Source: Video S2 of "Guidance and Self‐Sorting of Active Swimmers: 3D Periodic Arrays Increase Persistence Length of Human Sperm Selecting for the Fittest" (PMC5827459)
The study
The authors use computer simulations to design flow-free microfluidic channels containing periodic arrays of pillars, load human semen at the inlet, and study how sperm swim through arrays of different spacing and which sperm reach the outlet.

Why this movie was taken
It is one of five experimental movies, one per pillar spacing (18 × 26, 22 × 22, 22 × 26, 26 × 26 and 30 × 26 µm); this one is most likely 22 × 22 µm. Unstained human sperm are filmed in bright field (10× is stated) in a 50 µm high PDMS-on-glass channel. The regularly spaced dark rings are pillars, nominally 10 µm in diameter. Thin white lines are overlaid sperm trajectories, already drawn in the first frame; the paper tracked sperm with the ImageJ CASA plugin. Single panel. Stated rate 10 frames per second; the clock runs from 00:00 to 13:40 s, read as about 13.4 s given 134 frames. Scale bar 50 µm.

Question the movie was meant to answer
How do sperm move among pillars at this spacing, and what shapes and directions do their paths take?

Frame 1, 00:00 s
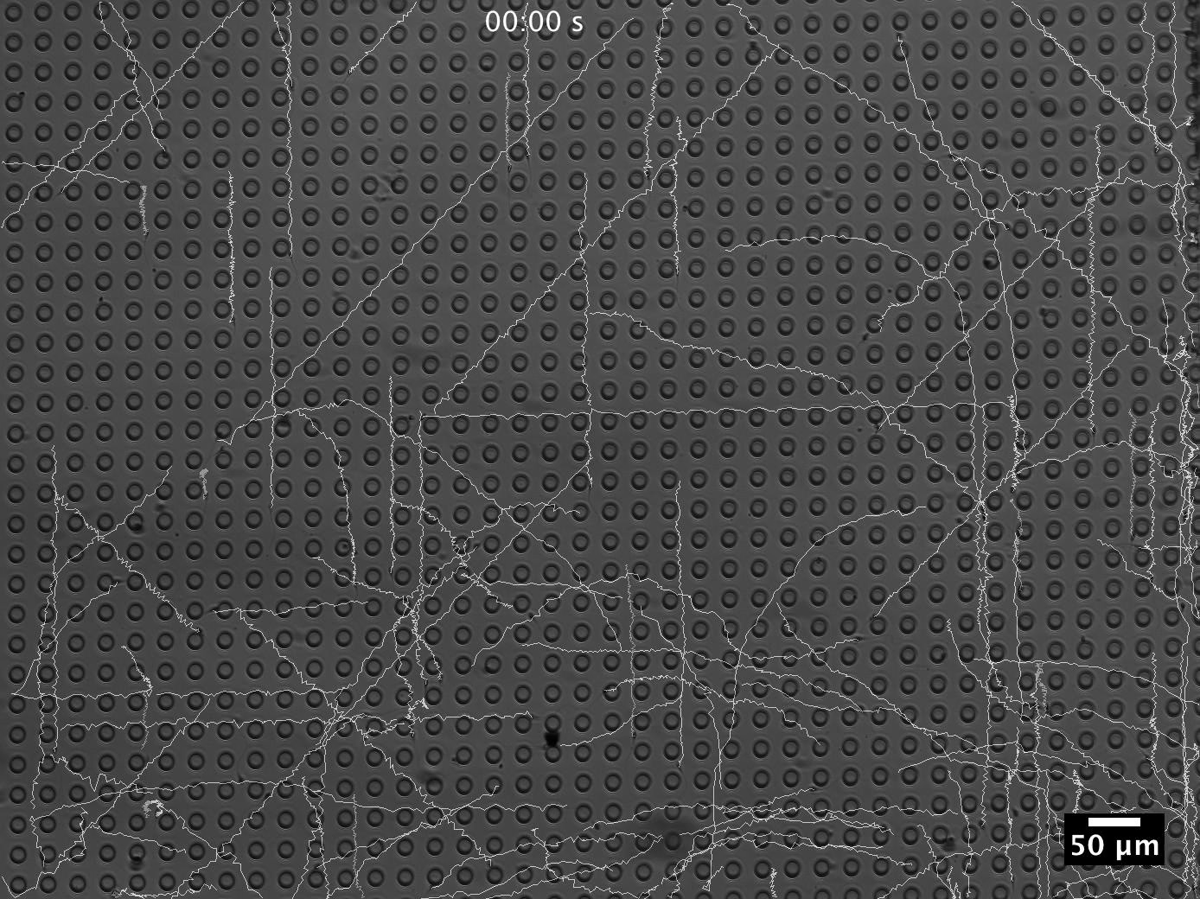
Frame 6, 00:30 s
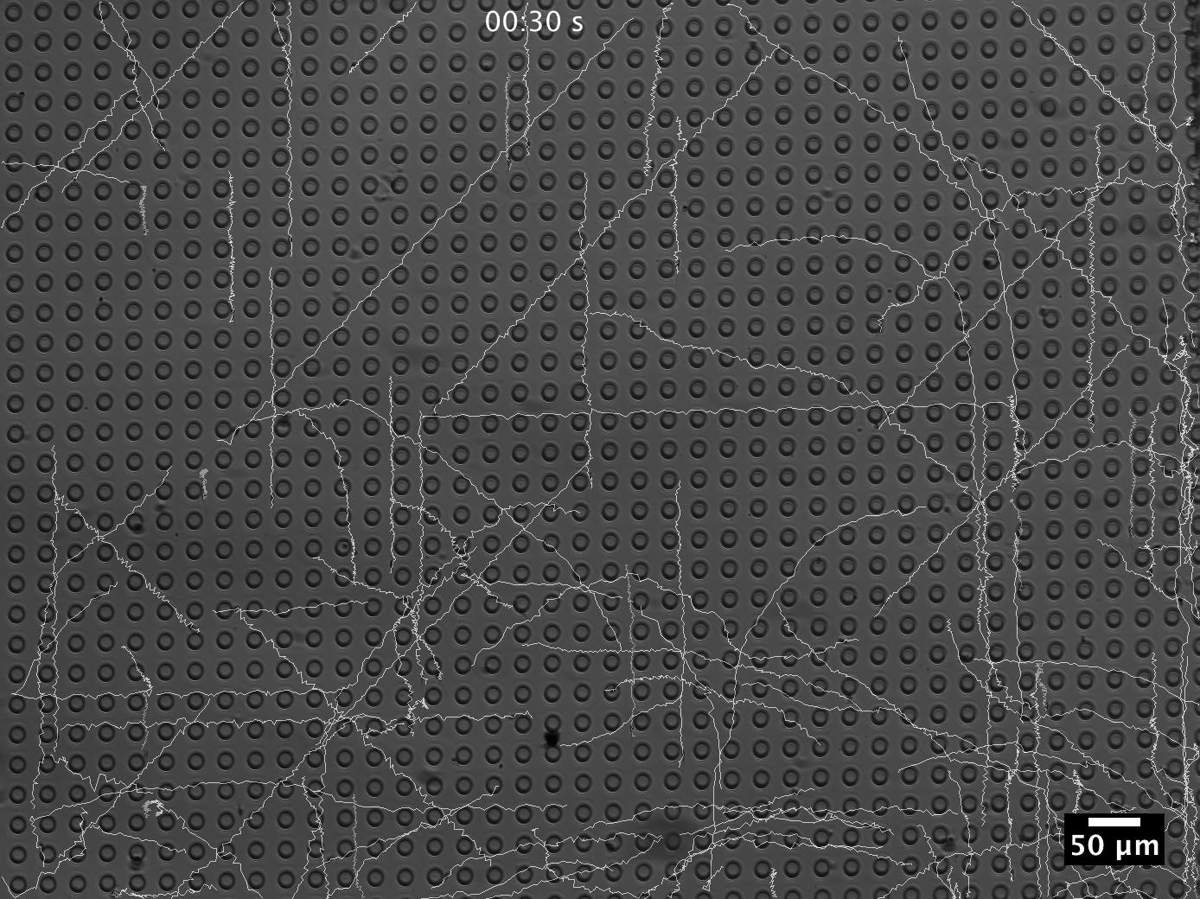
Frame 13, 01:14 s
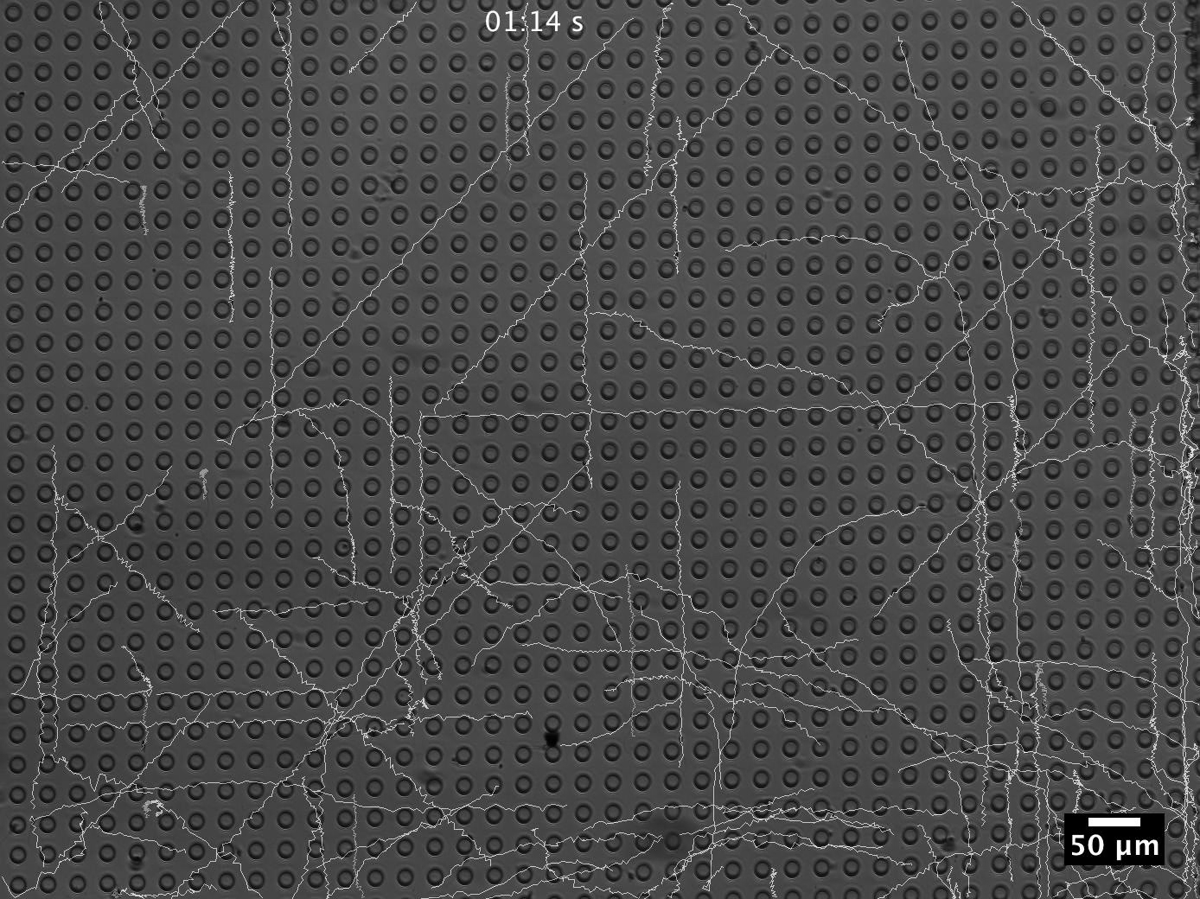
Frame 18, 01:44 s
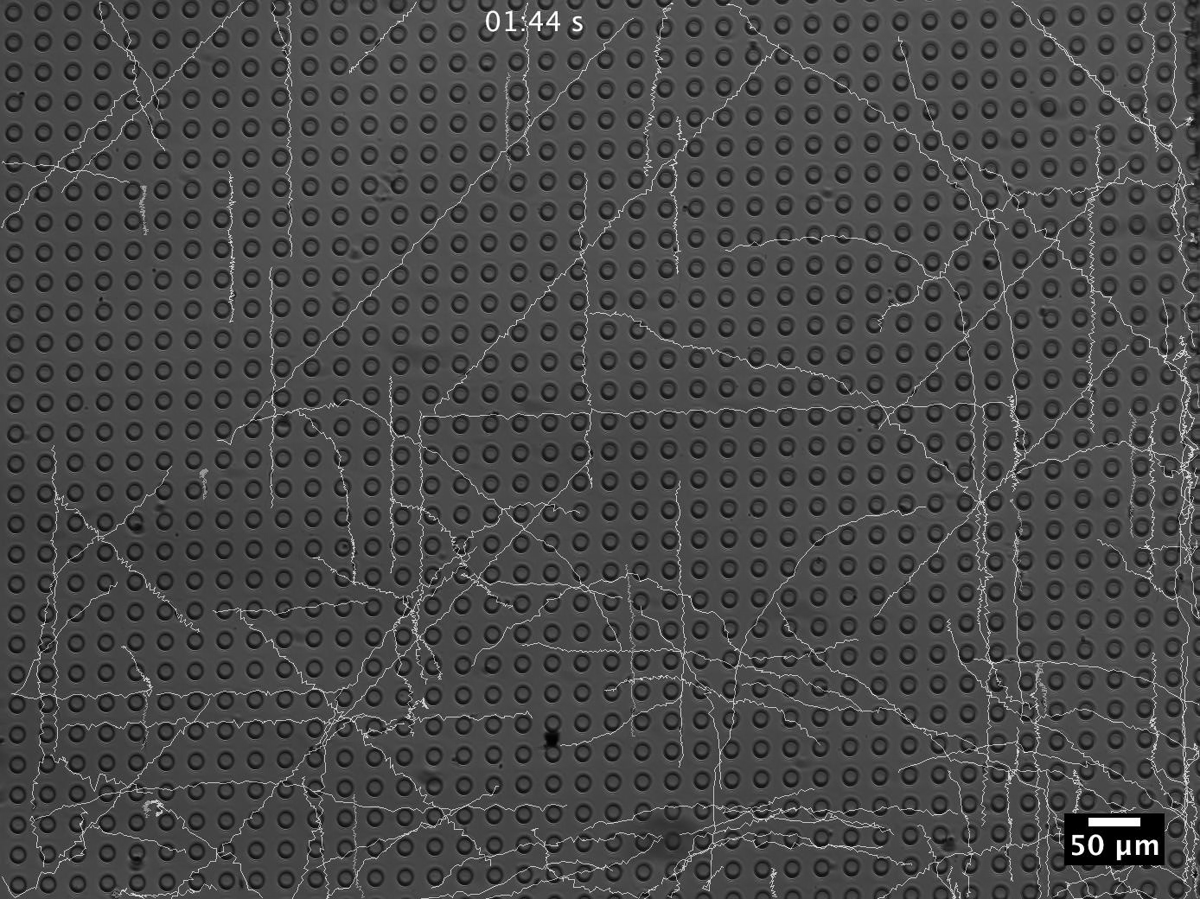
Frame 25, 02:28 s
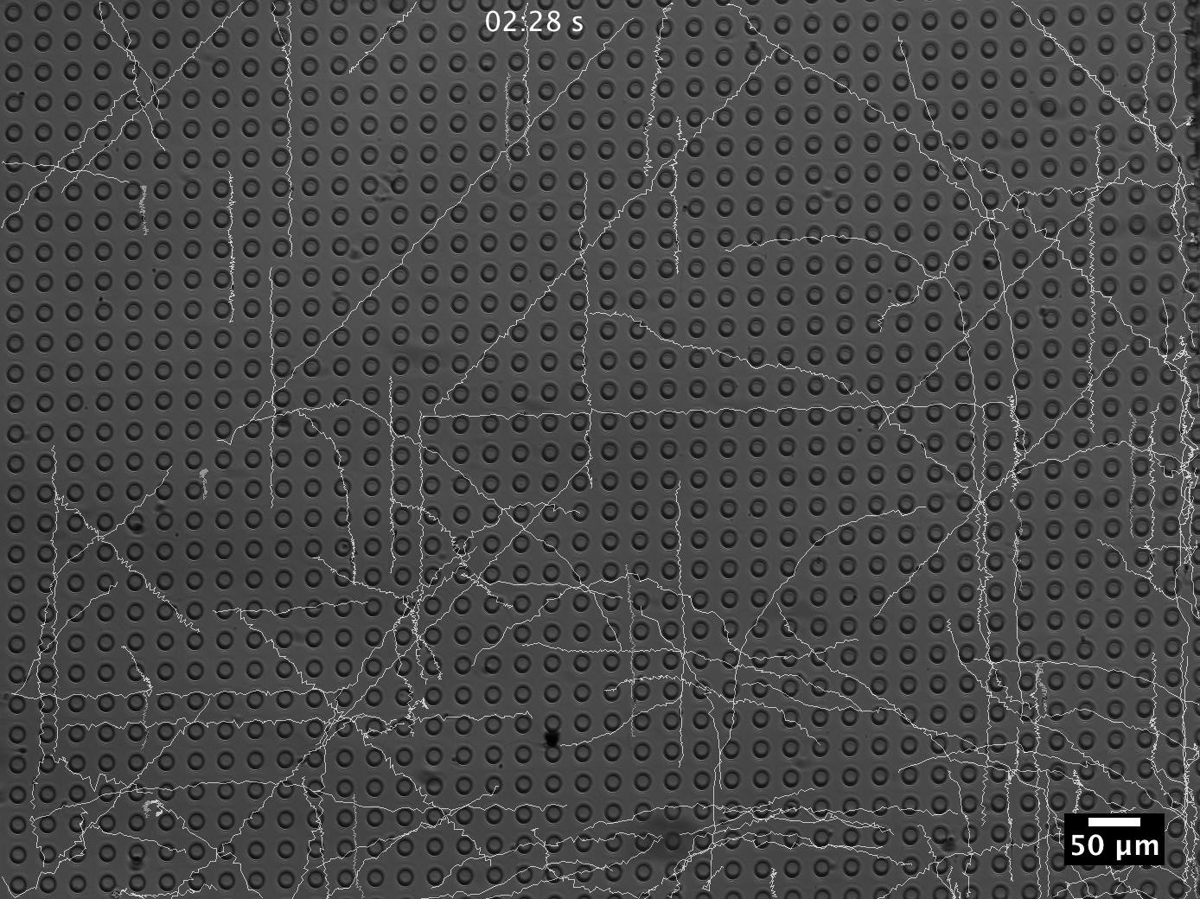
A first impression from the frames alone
Column traffic is one-way and mostly slow, while the rare opposite swimmers are fast: possible weak current with upstream orientation. Seen: 38 column tracks run toward one end of the channel and 2 toward the other, while row tracks run both ways in similar numbers. Column swimmers are slow (about 13 µm/s against a median near 18 µm/s for all cells), and the few going the other way are among the fastest. The notes favour arrival from the inlet. Arrival explains the shared heading but not directly why the minority is fast. Inference: a weak opposing current could explain all three facts. It would turn sperm upstream, subtract from the speed of the majority and add to that of the minority. Human sperm are known to orient upstream in gentle shear. Alternatively, only fast cells have had time to turn round and come back. Debris does not drift, but it may be stuck, so it does not rule out a slow current in a nominally flow-free device.

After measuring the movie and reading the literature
A hidden current in a "flow-free" sperm sorter
In a sperm-sorting channel described as flow-free, all four drifting tailless specks found move one way while most column sperm swim slowly the other way, so a weak back-current probably lowers their apparent speed; whether it also turns them upstream is not shown.

First, what is missing: beads and reservoir levels are the decisive test and cannot be had from a movie.

Most column sperm here do swim one way, and slowly: 38 tracks up against 3 down, while rows are balanced at 18 and 15. Speed is graded by heading, about 17 µm/s up, 33-36 along rows and 39-41 on downward diagonals. The fast opposite column swimmers are only three tracks, so the gradient over 117 tracks is the firmer fact.

The likeliest reason is that the water moves. The first reader thought debris was still. It is not: 4 of 4 moving tailless specks slide down, at roughly 11 to 39 µm/s, and every upward track in the same list turned out to be a sperm. The pillars stay put. The sperm show it in posture: 18 of 19 going right and 19 of 20 going left point their heads up-image of their travel, as a boat does when crossing a stream. Turning cells also speed up on heading down, though only 16 of 24 individually. Adding 15-19 µm/s back removes the link between speed and heading.

The evidence is not uniform. Estimates run from 8 to 39 µm/s. Diagonal swimmers tilt somewhat in S3 too, where little current is fitted, and in S4 downward diagonals tilt the wrong way. I therefore rest the case on specks and rows.

The current need not explain the shared heading. S3 has 139 columns up and none down with a fitted current near 1 µm/s, and here cells enter mainly at the bottom. Arrival from a source there suffices. I found no turning toward upstream: the mean is -3.1 degrees per second, which curved paths could cause, and for the slowest, aligned cells the test cannot decide. Upstream orientation is unproven, not disproved.

Of four other movies, S4 shows a clear, stronger current; three show a weak or unclear one.

The paper calls its device flow-free; in its text, tables and the figures I opened (1-3, S1, S2, S5) there is no passive-particle control and no speed by heading. Upstream swimming of human sperm under imposed flow is known (PMC4031982). What is left as new is small: lab-frame speeds in two of this paper's movies probably mix swimming with drift. The cause of the current is untested. Absolute speeds carry a scale doubt of about 25%.

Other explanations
1. Arrival and speed filter alone, no current (0.05). For: source at bottom; S3 one-way. Against: drifting specks (4 of 4), head tilt (37 of 39 row tracks), within-cell speed change; selection between cells gives none of these.
2. Current plus upstream turning as main cause of heading (0.2; overlaps with the favoured view). For: slow cells lie almost exactly at 90 deg; rheotaxis of human sperm is established. Against: no upstream turning measured, one-way traffic in S3 with little current. Not excluded for the slow, already aligned cells.
3. Head-axis imaging bias (contributes on diagonals). In S3, with little fitted current, up-diagonals also tilt: 33 of 44 and 40 of 45, medians 5-7 deg against 9-12 here. So diagonals are not clean evidence; S3 rows lean the same way (10 of 13, 6 of 8, not significant). In S4 the downward diagonals tilt the opposite way (1 of 7, 3 of 9 up-image), which a simple crabbing picture does not predict; that tracker also links fast cells poorly.
4. Stage drift (<0.01): pillars static.
5. Tracker errors (minor): some tracks join two cells at crossings (0 and 26).

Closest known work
Nearest opened: PMC4031982 (Kantsler 2014; passages): human and bull sperm turn upstream along walls under imposed, calibrated shear; too little flow leaves them noisy, too much sweeps them down. Same: human sperm moving against flow. Differs: flow imposed, no pillars, upstream turning shown. Left as new: only that a nominally flow-free pillar array carries a current in at least this movie and S4, biasing lab-frame speed.
PMC5827459 (source, opened): same movies, does not test for flow.
Abstract or opening only: PMC4804285 (passive rheotaxis of human sperm), PMC13723625 (hydrostatic flow used on purpose for rheotactic sorting), PMC9867731 (injected-flow sorter).
Five searches found no report of unintended current in this device; weak evidence of absence.

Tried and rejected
Tail-annulus body axis: too noisy (median crab 54 deg). Pooled faint-spot displacement histogram: dominated by near-static spots, no verdict. Velocity-stacked speck search returned candidates in both directions, including edge and wall spots near x 1185-1197 px and x 117 not inspected one by one; only the 11 segments of a check were. The automatic speck follower was captured by a cell at x~451. A fifth seed gave no track. Head-axis fit varies with position, -2 (top) to -11 (bottom), and -1.7 by the wall; heading mix differs, so not read as a flow gradient. S4 chains include false links; only 3 long straight ones quoted. Injecting -8 µm/s was recovered, which checks arithmetic only.

